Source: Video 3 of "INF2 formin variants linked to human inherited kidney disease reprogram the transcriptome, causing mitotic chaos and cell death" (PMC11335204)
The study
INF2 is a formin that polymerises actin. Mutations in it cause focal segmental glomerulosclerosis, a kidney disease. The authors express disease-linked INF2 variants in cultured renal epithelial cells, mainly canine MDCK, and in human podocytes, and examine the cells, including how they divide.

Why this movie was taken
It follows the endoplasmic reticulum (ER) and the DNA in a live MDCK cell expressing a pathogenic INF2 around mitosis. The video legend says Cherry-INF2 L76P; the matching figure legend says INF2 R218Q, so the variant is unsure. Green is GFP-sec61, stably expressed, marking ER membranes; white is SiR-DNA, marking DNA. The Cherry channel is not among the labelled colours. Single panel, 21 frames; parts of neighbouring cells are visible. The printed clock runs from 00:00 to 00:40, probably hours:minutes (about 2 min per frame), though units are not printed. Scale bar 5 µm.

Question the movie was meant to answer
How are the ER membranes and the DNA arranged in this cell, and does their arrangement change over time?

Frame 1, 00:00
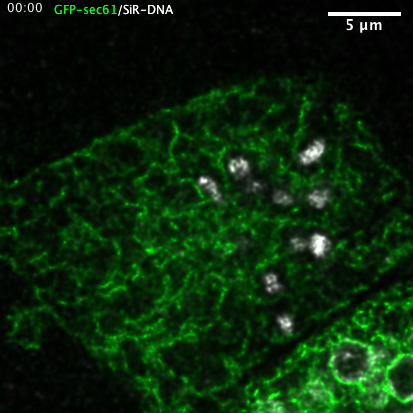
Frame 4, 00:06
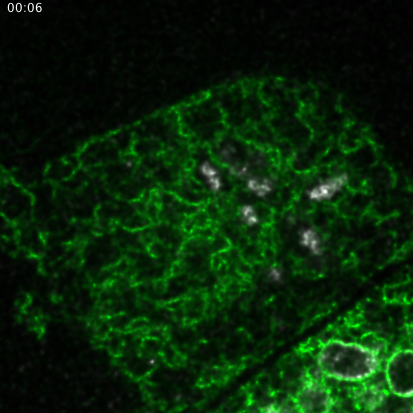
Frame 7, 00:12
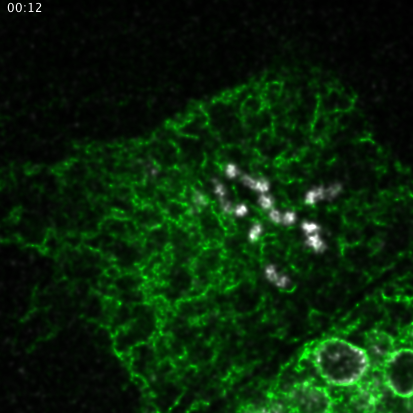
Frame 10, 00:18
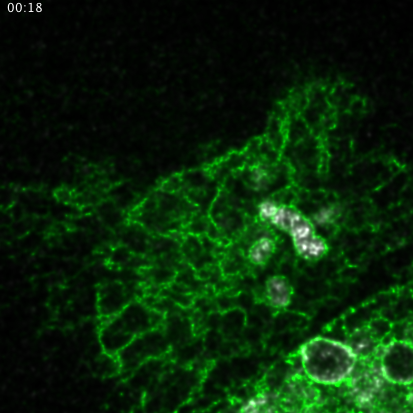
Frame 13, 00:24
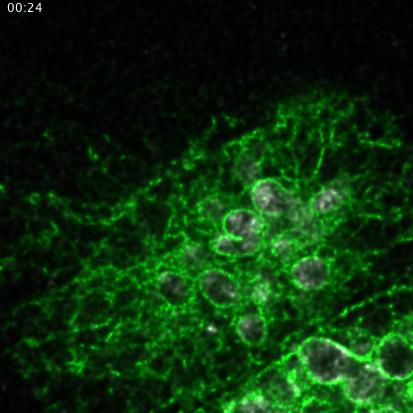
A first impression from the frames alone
Some chromatin on the ER-rich side may be coated by ER earlier than the rest. Seen: diffuse sec61-rich patches with only faint SiR-DNA lie on the ER-rich side at 00:04, 00:12 and 00:14. At 00:14 a small outlying clump on that side already carries sec61 haze while the bright row does not yet have a clear coat; by 00:16 all clumps in view are coated. Known: in other cells, misaligned chromosomes lying outside the spindle region can be ensheathed by endomembranes during mitosis and are then prone to missegregate and form micronuclei. Inference: two populations may exist here, chromatin embedded in ER before exit and chromatin wrapped at exit. This qualifies the notes' idea of a single synchronous switch. The patches may instead be out-of-focus chromatin under ordinary ER.

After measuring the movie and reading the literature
Early membrane coating of some chromosomes not shown
In one dividing cell, some dim chromosome clumps overlap with membrane signal early, but none of 14 clump measurements in the two frames before the switch shows a real coat, and three of the four clumps in view gain one together at 16 minutes.

The test that would settle this, 3D imaging with an envelope marker, cannot be run on a one-plane movie of one cell. As this cell leaves mitosis its scattered chromosome clumps gain an ER coat and become micronuclei. Are clumps on the ER-rich side wrapped first?

What is seen. After channel separation, faint DNA patches filled with sec61 do lie on the ER-rich side at frames 3, 7 and 8. In frames 7-8, 3 of 3 moderately dim clumps in dense ER are filled (1.05-1.25 times local ER), against 0 of 2 in sparse ER (0.60, 0.63). A fainter third ER-side patch at frame 8 is not filled (0.71). So the haze is real signal, and neither dimness nor ER density alone predicts it.

What it is not. In frames 7-8, 0 of 14 clumps have a rim stronger than the same mask dropped on DNA-free ER; at frame 9, 3 of 4 do, the ER-side clump only borderline (p=0.05). Artificial 30-level rings were found on 5 of 5 frame-8 clumps but 1 of 2 at frame 7, and 15-level rings on none, so a weak early coat remains possible.

The frame-3 patch becomes a brighter clump in an ER hole at frame 4 (sec61 1.09 to 0.34). That link is clear; links through frames 4-6 are less sure. Overlap with ER above or below the plane is the simplest account, but focus itself was not tested.

What goes against this. At frame 7 the followed clump is still bright, yet its interior sec61 (0.83) is the highest of 34 bright clump-frames (next 0.56), and it rises again at frame 8. Real recruitment 2-4 minutes early could look like this. I therefore give overlap about 70% and the early lead about 20%, with 12% for the wider novel case.

In Video 1, the other DNA/ER movie, midzone chromatin of one cell sits among invading ER, but 0 of 21 clump-frames there have a rim above local ER. In the other cell, one mass and a trailing speck have a rim at frame 12 (p=0.00) and the second mass at frame 13 (p=0.22 then 0.00): small offsets occur at exit (one cell), but that is not pre-exit wrapping.

The paper reports ER invasion followed by micronuclei, with this movie in Fig. 4I at 0, 16, 24, 32 and 40 min; I found no per-clump timing. Pre-exit ensheathing of misaligned chromosomes is established in other cells by 3D imaging and EM (PMC9066052). Nothing new is demonstrated here.

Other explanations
1. Real ER recruitment to ER-side chromatin, 1-2 frames (2-4 min) before the row. About 20%. For: interior 0.83 at frame 7 while DNA is still bright, highest of 34; 3 of 3 against 0 of 2 filled in frames 7-8. Against: no rim above null in either frame; only one clump traced; its frame-9 rim (1.65, p=0.05) is weaker than the row's (2.20) and the bottom clump's (1.88). Would need 3D imaging.

2. Ensheathing in ER layers throughout mitosis. About 5%. For: known in other cells (PMC9066052). Against: the tracked clump is in an ER hole in frames 1-2 and 4-6 (5 of 6 early frames). Loose layers out of plane cannot be excluded.

3. Clipping hides a coat on the bright row. About 3%. For: clipping does lower sec61 on the brightest pixels. Against: few clipped pixels, and a 30-level ring on the row is found (p=0.00).

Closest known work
PMC9066052 (opened in passages), Ferrandiz et al. 2022: misaligned chromosomes beyond the exclusion zone are surrounded by GFP-Sec61β, lie in several membrane layers by SBF-SEM, and promote micronuclei. Same: sec61 with DNA, chromatin among dense ER before exit. Differs: RPE-1/HeLa/DLD-1 cells, 3D kinetochore mapping and EM; here MDCK with pathogenic INF2, one plane, no proven ensheathing. Left as new: nothing demonstrated; only an untested possible 2-4 min lead of ER-side chromatin.
PMC11335204 (opened, source): ER invasion then micronuclei; no per-clump timing found.
PMC6706241 (search result only): midzone Aurora B and nuclear envelope reformation; a possible reason for offsets between masses.
PMC5814256 (search result only): lagging chromatin assembles lamin A/C but not pores.
PMC11431639 (search result only): INF2 variants alter ER in living HeLa cells.

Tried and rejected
- Dim DNA alone explains haze: rejected (rho=-0.01, n=54).
- Local ER density alone: rejected (rho=0.02).
- Saturation: too few clipped pixels.
- Rim test too weak: 30-level rings found on 5 of 5 frame-8 clumps, but only 1 of 2 at frame 7; 15-level rings missed on all. Weak coats stay open.
- Wrong track: links rechecked. Step 3 to 4 holds; steps 4-6 are partly ambiguous between two lobes.
- Video 1 midzone as a repeat: ER-bordered holes seen at some frames, but 0 of 21 clump-frames have a rim above local ER. At frame 6, before that set, one upper-cell clump reached p=0.07.
- Videos 4 and 5 not opened: by their captions neither carries an ER marker.

